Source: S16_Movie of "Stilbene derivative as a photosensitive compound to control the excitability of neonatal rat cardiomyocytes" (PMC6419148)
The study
The authors grow confluent monolayers of ventricular heart muscle cells from neonatal Wistar rats and test how c-TAB, a molecule with trans and cis forms that is switched by near-UV light, affects electrical excitation of the layer and voltage-gated ion channel currents in single cells.

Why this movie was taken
The text assigns movies S12 to S18 to a dose series in which trans-c-TAB was added to monolayers at 5-30 µM, at room temperature (given as 20 or 23 °C) and 37 °C. The caption is only "S16_Movie", so the concentration and temperature here are not known. The layer is loaded with the calcium dye Fluo-4, which brightens when calcium inside cells rises, and is filmed through a macro-view microscope with an intensified camera; grey level is dye fluorescence, and the images may have been processed. Single panel, no labels. The methods give 50 frames per second, but the file repeats frames, so its playback timing is uncertain. No scale bar.

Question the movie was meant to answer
At this dose, does calcium activity appear in the layer, and if so, where does it start, how does it travel and how fast?

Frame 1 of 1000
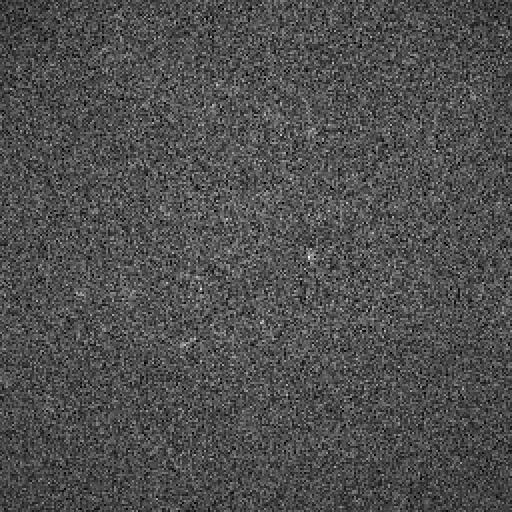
The layer is a confluent sheet of neonatal rat ventricular myocytes, wired together by gap junctions so that it behaves as one excitable tissue. Normally a depolarised cell passes current to its neighbours; their sodium channels open and fire the upstroke, L-type calcium channels follow, and the entering calcium triggers further release from the sarcoplasmic reticulum through ryanodine receptors. Each cell's Fluo-4 then brightens, until SERCA and the sodium-calcium exchanger clear the calcium, so an action potential crosses the sheet as a band of raised calcium. Trans-c-TAB is being tested on this chain: if it reduces the inward currents, waves should slow, break or fail, and altered potassium currents would change recovery.

The layer is probably already active when the recording opens. Under heavy camera noise, groups of myocytes stand a few percent above their surroundings: an oblique chain running from the upper left toward the upper middle, and a looser patch left of the central bright spot. They look like the trailing parts of a wave that crossed before filming began. The rest of the sheet appears to be at diastolic calcium. The brighter middle probably reflects uneven illumination, and the sharpest small points may be single cells with high resting calcium, dead cells or trapped dye. One frame cannot give direction or rhythm.

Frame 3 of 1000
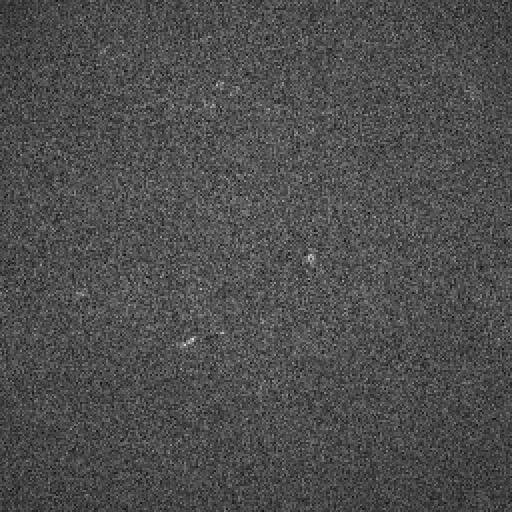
The groups of myocytes in the upper left and left of centre keep their raised calcium: the oblique upper chain and the looser patch are still there, and the chain stands out more clearly. Activity that stays in the same neighbouring cells while the random noise changes is real, so part of the layer is still in a calcium transient and was not silent at the start. Two frames span about 40 ms at the stated camera rate (playback timing is uncertain), too short for the front to shift visibly.

The brightest spots hold their places, including a small ring-like one near the centre and an elongated one to its lower left, so they are fixed structures in or on the layer. They look sharper because the noise falls as the images are averaged over time, not because calcium has risen. Their immediate neighbours show no spreading activity, so they are not acting as pacemakers here. They are probably damaged or rounded cells with high calcium, or dye-retaining debris.

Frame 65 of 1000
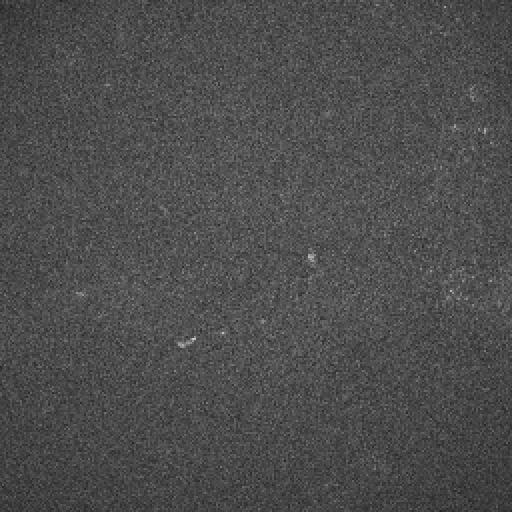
The layer is finishing one wave and starting the next. The chain of active myocytes in the upper part moves toward the upper left and dims, and the patch left of centre fades as calcium is cleared.

At about frame 15-25 a new group fires at the right margin, a little above mid-height. From there excitation spreads as a small half-ring: cells above, below and further inward fire while the first ones dim, so by the end the activity looks like two clusters. A front that widens around one place suggests a focus, or a narrow breakthrough from outside the view, close to this margin. The arc expands at roughly a sixth of the field's width per 50 frames (1 s if the stated rate holds), so conduction looks slow. Reduced sodium or calcium current under trans-c-TAB could cause this, but cooling, poor coupling and uneven dye could contribute.

A second, faint group appears at the lower edge right of the middle, and another begins near the upper right corner. They are separate from the arc and probably enter from outside. The fixed bright spots still show no spread to their neighbours.

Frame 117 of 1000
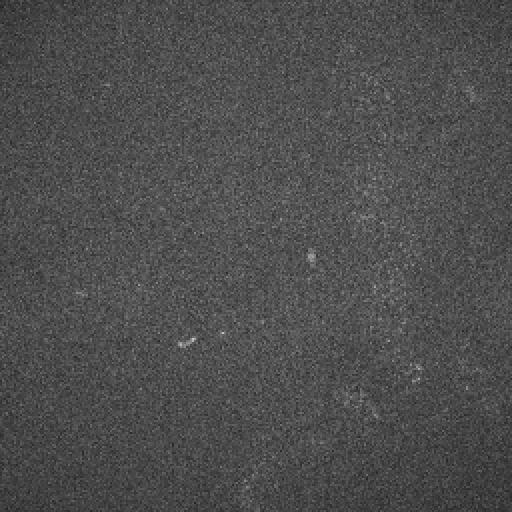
Three sources of excitation are merging into one long front. The two right-hand clusters are the limbs of the same expanding half-ring. Its upper limb meets the separate front arriving from the upper right corner at about frames 83-99, and the joined limbs become a diffuse band running down the right-of-centre part of the layer. The lower limb stays attached to the right margin and runs down along it, so the small groups behind the band's lower end are this limb rather than late-activated cells. Meanwhile the group from the lower edge grows into an oblique segment that approaches the band from below.

The lower part of the arc is sparse around frames 90-100 but does not disappear, so excitation passes through cells with small or scattered calcium signals rather than stopping. Gap-junction current from several active neighbours probably brings such cells to threshold where the local margin is low, as reduced sodium current would cause. The band advances about an eighth of the field's width in some 43 frames, which suggests slow conduction, though scale and timing are uncertain.

The central bright spot lies ahead of the front and still recruits no neighbours.

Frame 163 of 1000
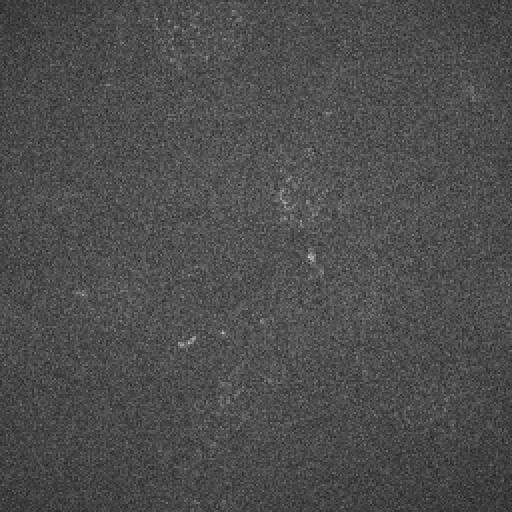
The merged front is dividing again. The lower-edge segment touches the lower end of the band early in the interval, and the calcium signal is strongest around that place near frame 133. The pieces then move apart: myocytes at the band's upper end relay excitation leftward into a clear cluster just above the central bright spot, the lower segment moves inward, and the middle of the band fades as its cells clear calcium.

The group at lower right spreads downward and a little toward the right margin, then fades. It is entering cells that have not yet visibly fired in this wave. It weakens close to cells that the lower limb of the arc excited some 40-50 frames earlier, which are probably still refractory. Almost no cells there fire twice, so the movement fits the last part of an expanding front running out of excitable tissue better than a front returning into recovered tissue.

A separate group lights up at the upper edge at about frame 147 and spreads inward, apparently a front from outside the view. Reduced inward current under trans-c-TAB or patchy coupling could each make the sheet conduct in such pieces.

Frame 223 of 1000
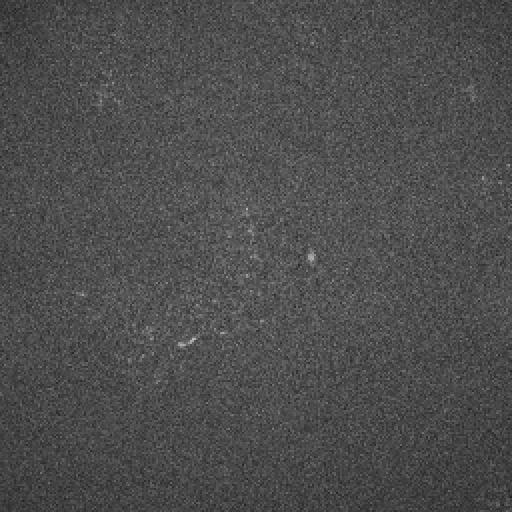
Excitation keeps passing from myocyte to myocyte, and the two inward-moving pieces join. The cluster above the central bright spot grows down to it by about frame 171, then spreads left of it without a real break. The lower segment climbs past the elongated bright structure, and by about frames 205-219 its cells connect with those beside the spot, forming one oblique front. The earlier gap was therefore dim or delayed conduction, not lasting block. The spots start no wave of their own; the front simply passes them. Near the centre it covers about a seventh of the field in 50 frames, close to its rate further right, so conduction here is slow but not slower.

The upper-edge group expands as an arc, leftward, rightward and deeper into the layer.

The lower-right group fades by about frame 189. A small group then fires in the lower right corner near frame 207, and the right margin starts again at about 217-221. Cells there have recovered. A repeating focus or breakthrough at this margin explains the restart simply. Return of the faded lower-right group would need a jump of half the field in under 30 frames, about six times the measured speed, though a path outside the view cannot be excluded.

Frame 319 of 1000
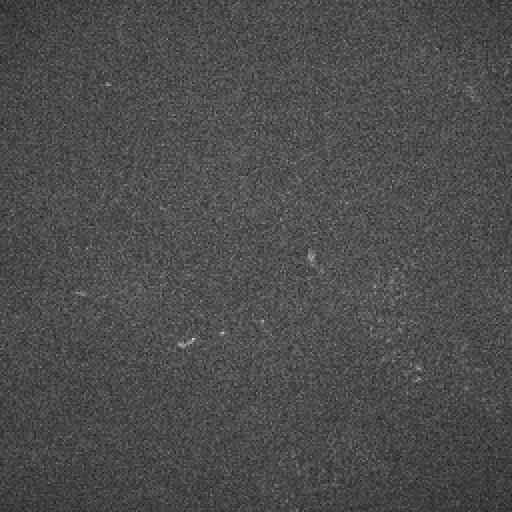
A second wave has entered from the right margin about 200 frames after the first, but only half of it gets through. The margin cells fire and the half-ring starts to expand as before. Its upper limb then fades by about frame 280-300, and the upper right-of-centre myocytes, which fired strongly in the first wave, show no detectable calcium rise by the end. A front from the upper right corner also fires on time but stops near where it entered. Only the lower limb continues, forming a short speckled band in the lower right-of-centre part, while another front appears at the lower edge.

The failing cells had fired about 200 frames earlier, whereas their neighbours below recovered in time to fire. Local block from a low margin of excitability or slow recovery is the likely reason; reduced sodium or calcium current, or greater potassium current, under trans-c-TAB could produce either, as could weak coupling. The surviving front moves at the same rate as the first wave's, about 15% of the field per 50 frames.

The first wave's joined front moves on to the left part of the layer and toward the lower left, where it fades.

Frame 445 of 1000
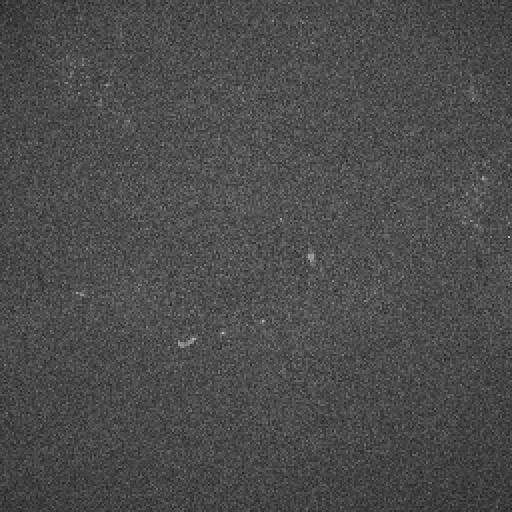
The second wave dies out inside the layer. Its lower band joins the segment from the lower edge by about frame 337, then splits. One piece shifts down and slightly toward the right margin and fades by about 400. The other moves inward as a small cluster below the central bright spot, shrinks without spreading and is gone by about frame 425. The myocytes above the spot and throughout the left part, which fired in the first wave, show no detectable calcium rise this time. Excitation probably failed here: a small front with little tissue behind it supplies too little current to bring many resting neighbours to threshold. Block is inferred from missing calcium, not from voltage. In the related compound azoTAB, the trans form at 0.1 mM lowers sodium and calcium currents and cuts the calculated safety factor for conduction (PMC4807758); trans-c-TAB may act in this way.

The upper-edge front enters about 210 frames after its last entry and expands as a broad arc, despite the failed upper part of the right-hand wave, so it does not depend on that tissue firing.

The right margin fires again at about frames 423-429. Its steady timing after a failed wave points to a source outside the blocked tissue.

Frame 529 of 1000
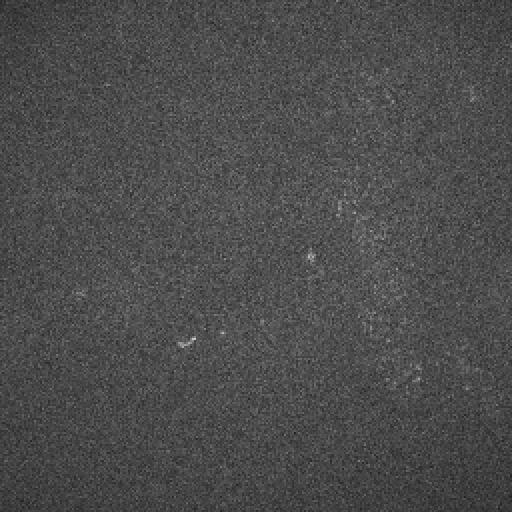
The third wave spreads through the whole right-hand side again, including the upper right-of-centre myocytes that did not fire in the second wave. They have now had about 400 frames to recover, and that longer rest probably brought them back to threshold. From the right margin excitation expands as a half-ring; its limbs look like upper and lower clusters while the first cells dim. The upper limb meets the front from the upper right corner at about frames 500-513, and together they form the long speckled band right of centre. The upper-left part of the preceding upper-edge arc fades.

The lower limb runs down along the right margin and accounts for the activity at the band's lower end. No separate group enters from the lower edge in this cycle, unlike the first two, so that entry is an independent and less reliable source.

The band advances about a quarter of the field width in 84 frames, the same rate as in both earlier waves. Under trans-c-TAB speed is therefore steady from beat to beat, while the amount of tissue that responds varies.

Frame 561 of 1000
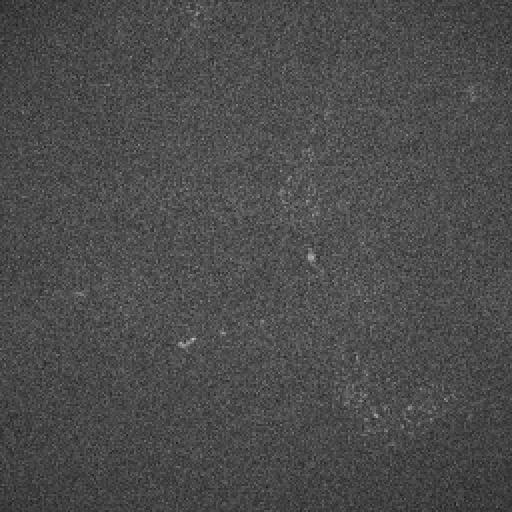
The lower end of the wave swells and forms a hook. Myocytes at the bottom of the long band excite cells further down, and the active group also widens toward the right margin by roughly a tenth of the field. These cells lie between the band and the lower limb that had come down along the margin, and they are firing for the first time in this wave. The hook therefore looks like the closing lower part of the expanding half-ring, moving mainly downward into cells not yet excited. It does not visibly re-excite cells that have already fired, as a re-entrant turn would have to do.

The band's middle thins as calcium is cleared, while its upper end recruits a cluster above the central bright spot, about a tenth of the field in 32 frames. These cells fired in the first wave and not in the second, so the inward route has come back after a missed beat rather than being lost under trans-c-TAB.

The upper-edge group also reappears at about frame 561, about 200 frames after its last entry.

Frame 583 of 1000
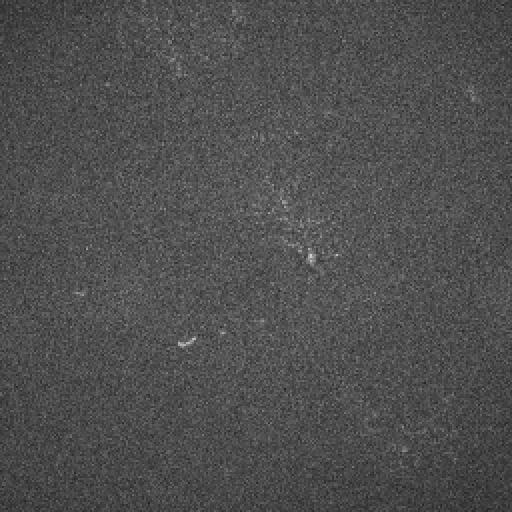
Excitation now passes through the centre of the layer while the lower-right hook runs down. Myocytes above the central bright spot raise calcium more strongly and recruit neighbours down toward it over about 15 frames, leaving an oblique chain that ends at the spot. A fainter group above the chain also appears. The first wave followed this route about 400 frames earlier, so the path is probably a lasting property of the sheet's coupling or excitability, although the second wave failed to use it.

The spot looks brighter at the end, but no more so than the cells around it, and in the last few frames the whole field lightens together, probably from a change in illumination or camera response. The spot therefore gives no evidence of its own transient and may still be dye-retaining debris or a damaged cell.

The hook shifts further down and shrinks. Calcium clearance explains the dimming behind it; its leading edge probably runs out of excitable tissue or becomes too faint to detect, and no re-entrant loop closes. The upper-edge group spreads leftward and deeper, as before.

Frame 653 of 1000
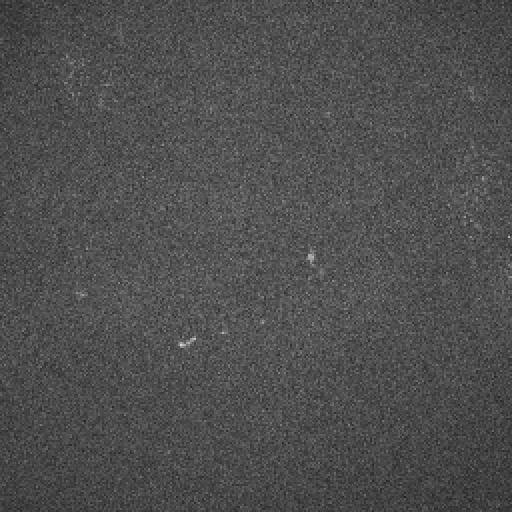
The third wave ends near the middle of the layer, and a fourth begins. Myocytes around and left of the central bright spot fire next, but the active group stays there as a diffuse patch and fades by about frame 650. The left part of the sheet, which fired in the first wave, shows no detectable rise. No lower-edge front came to join this wave, so the central piece may have lacked the extra current needed to go further under a reduced safety margin.

A smaller group above it moves up and meets the downward-spreading upper-edge arc at about frames 605-617. Both then end there, as expected when two fronts meet and each finds refractory cells ahead. The arc's other end continues toward the upper left.

The whole field lightens at once by about frame 587, and slightly at about 635. This is probably an imaging change, because it has no front.

The hook fades by about frame 603, and the right margin starts again at 623-633. The gap between them is more than half the field, so a direct return would need more than six times the measured speed. A focus or breakthrough at the margin fits better, though a source outside the view remains unseen.

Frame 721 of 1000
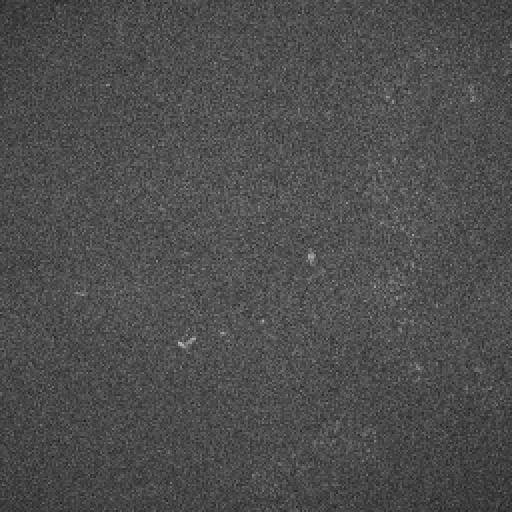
The fourth wave spreads over the full right-hand side, as the first and third did. Excitation expands from the right margin as a half-ring, seen as upper and lower clusters once the first cells dim. The upper limb meets the front from the upper right corner at about frame 700-711, which explains the sparse upper-right group shifting inward, and together they build the long band right of centre. Upper right-of-centre myocytes thus respond after one interval of about 200 frames this time, although the same interval was too short for them in the second wave, so they seem to sit close to the limit of recovery.

The arc becomes sparse on its way but stays traceable, so this stretch has small or scattered calcium signals rather than block. The front covers roughly a sixth of the field width in 68 frames, so conduction remains slow without progressive failure under trans-c-TAB.

A front enters at the lower edge again at about frame 697, after missing the third cycle. It is still separated from the band by a gap, which supports an independent entry from outside the view. The upper-left group fades as its calcium is cleared.

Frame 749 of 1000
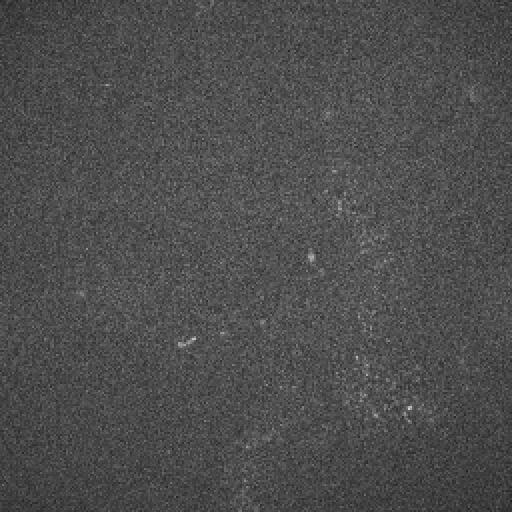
The fourth wave's band and the lower-edge front run into each other, so three limbs meet at the lower end of the band: the band itself, the oblique segment from below and the limb along the right margin. They join by about frames 735-743, and calcium is highest at that meeting place. Where fronts converge, each cell receives gap-junction current from more neighbours, which may recruit more of them at nearly the same time.

In the last ten frames or so the right-hand side of this junction begins to push downward and toward the right margin, as the hook of the third wave did. The cells it enters have not visibly fired in this wave, so the movement is the front filling the remaining gap and not evidence of re-entry.

The upper part of the band advances inward by nearly a tenth of the field in 28 frames and becomes a narrower chain above and to the right of the central bright spot. The spot itself has not clearly brightened. The sparse upper-right cells dim, apart from one patch there that stays fixed and is not part of the moving activity. Trans-c-TAB does not stop conduction here.

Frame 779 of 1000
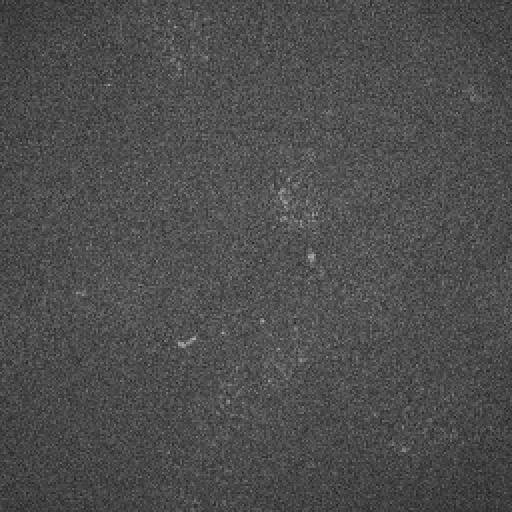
The joined fronts of the fourth wave separate into pieces travelling away from where they met. The lower part becomes a chevron: its left limb climbs up and inward toward the elongated structure, while its right limb slides down and toward the right margin and weakens. Cells between them have just fired and are clearing calcium, so neither limb can go back. The right limb is approaching cells that fired some 40-50 frames earlier, which are probably refractory, and it again closes no circuit.

The upper part of the band narrows but stays traceable as it moves inward, then strengthens into a cluster above the central bright spot over the last ten frames. Excitation is therefore passed on through a thin, dim stretch without block. The spot has not clearly brightened, and a gap still separates this cluster from the left limb below.

Cells at the upper edge fire at about frame 759, about 200 frames after their last entry, then relay excitation leftward and deeper. They start well away from the upper-right front in the view, though the two could be linked above it. Trans-c-TAB has not stopped this rhythm.

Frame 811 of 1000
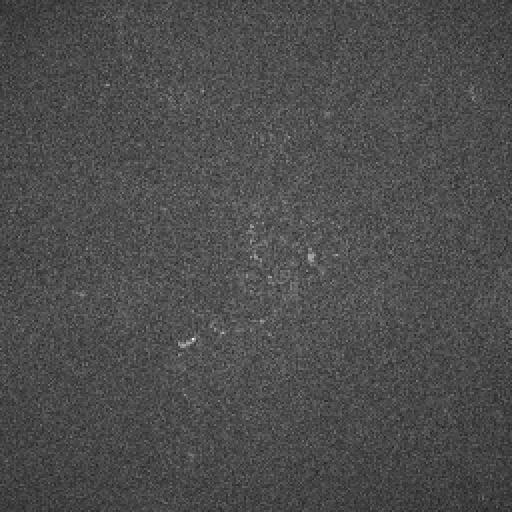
The two inward-moving pieces of the fourth wave meet, so excitation gets through the weak region between them. Myocytes above the central bright spot recruit neighbours down to it, forming the same oblique chain as in the third wave roughly 200 frames ago. Meanwhile the left limb of the lower front climbs toward the elongated structure, and by about frames 799-807 its active cells connect with the chain. The result is one long oblique front, much like the one in the first wave. In the third wave, which had no lower-edge front, the central group remained alone. The joined front therefore probably delivers more current to the resting cells to its left than a small patch can.

The central spot and the elongated structure look brighter as the front arrives, but not beyond the rise in the cells around them. Neither shows a clear transient of its own, so they may still be damaged cells or debris lying in the active tissue.

The lower-right group fades by about frame 801 without closing a circuit, and the upper-edge group moves deeper as it dims. Conduction under trans-c-TAB remains patchy, but here it is sustained.

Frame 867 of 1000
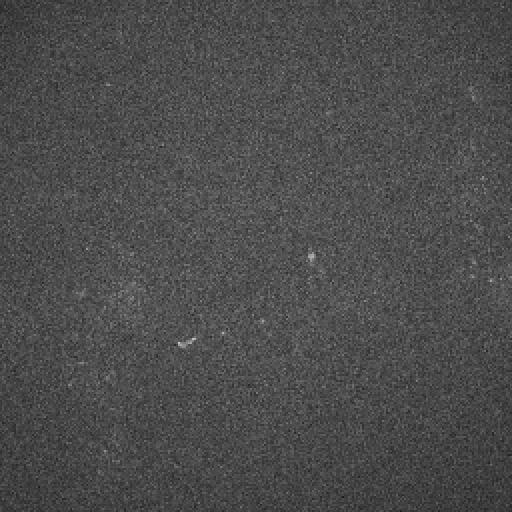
The fourth wave crosses to the left side of the layer, as the first did and the second and third did not. The group beside the central spot dims while the joined front moves past the elongated structure and recruits cells to its left and below. These gather left of centre and extend toward the lower edge, then begin to dim. The left-side myocytes fire here for the first time in about 600 frames, so roughly one right-margin wave in three reaches them. Their long rest means that refractoriness cannot explain the missed beats there; the waves failed before arriving. Two small points near the elongated structure stay lit after the front passes and are fixed structures.

A group in the lower right corner fires at about frames 815-829, and the right margin starts a fifth wave at about 833-841, again about 200 frames after the last start. The corner fired shortly before the second wave too, but showed little or nothing before the third and fourth, so it is not needed to trigger the margin. A local focus or narrow breakthrough, producing the compact group that spreads into upper and lower clusters, remains the simplest reading; an unseen loop cannot be excluded.

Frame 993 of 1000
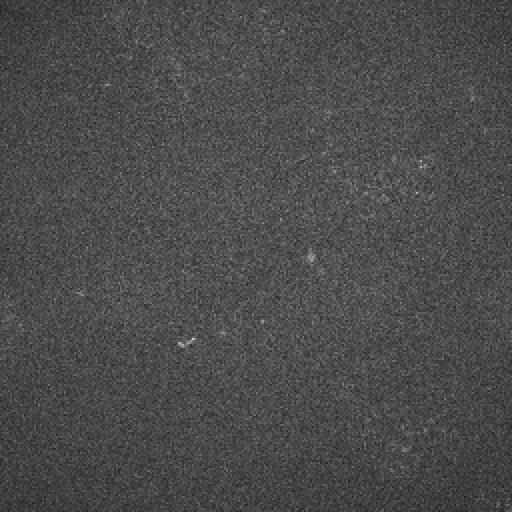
The fifth wave repeats the partial pattern of the second. From the right margin the half-ring starts to expand, but its upper limb fades by about frames 897-907, and only the lower limb goes on to form a lower right-of-centre band. The upper cells had fired about 200 frames earlier and again seem to lie at the limit of recovery. No lower-edge front enters. The band's lower end swells by about frame 951, then opens into a U-shaped hook that moves down and fades.

This time the front from the upper right corner does not stop. It creeps downward and inward, and at about frames 967-985 it excites the upper right-of-centre myocytes that the right-hand wave had missed, some 50 frames later than they would have fired by the usual route. Delay gave these cells time to recover. Such a detour around a temporarily blocked region is a known condition for starting re-entry, but no loop is seen.

The fourth wave reaches the left margin low in the layer and fades. The upper-edge front enters again at about frame 955, and the lower right corner fires near 977. Under trans-c-TAB the rhythm is steady, while conduction fails and recovers locally.

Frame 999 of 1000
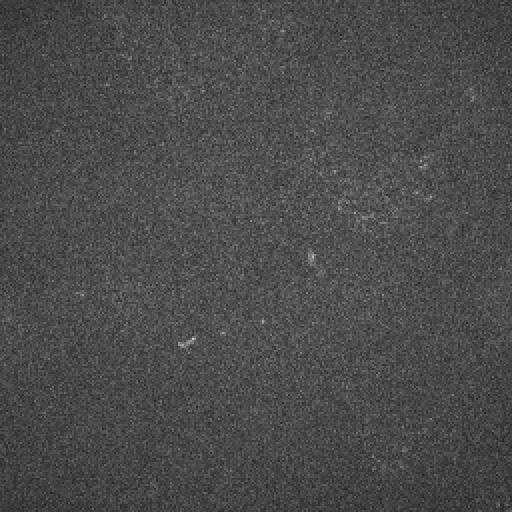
The fifth wave is still passing from cell to cell as the recording ends. Above and to the right of the central bright spot, the late front from the upper right opens into a small arc: myocytes on its upper side dim, and those on its lower side raise calcium more clearly, forming a short oblique row by frame 999. The active edge moves a few percent of the field toward cells missed earlier in this wave. It is not on the earlier schedule: the cluster above the spot, due by about frame 990, has not appeared, and the spot has not brightened. Whether this detour revives the wave or dies out is not recorded. The patch to the upper right stays fixed.

The lower-right group shrinks as calcium is cleared, again without closing a circuit. At this dose of trans-c-TAB the layer remains rhythmically excitable at the right margin and upper edge, but successive waves penetrate it to different depths. Their source is unseen, and absolute speed cannot be given without a scale and reliable timing.

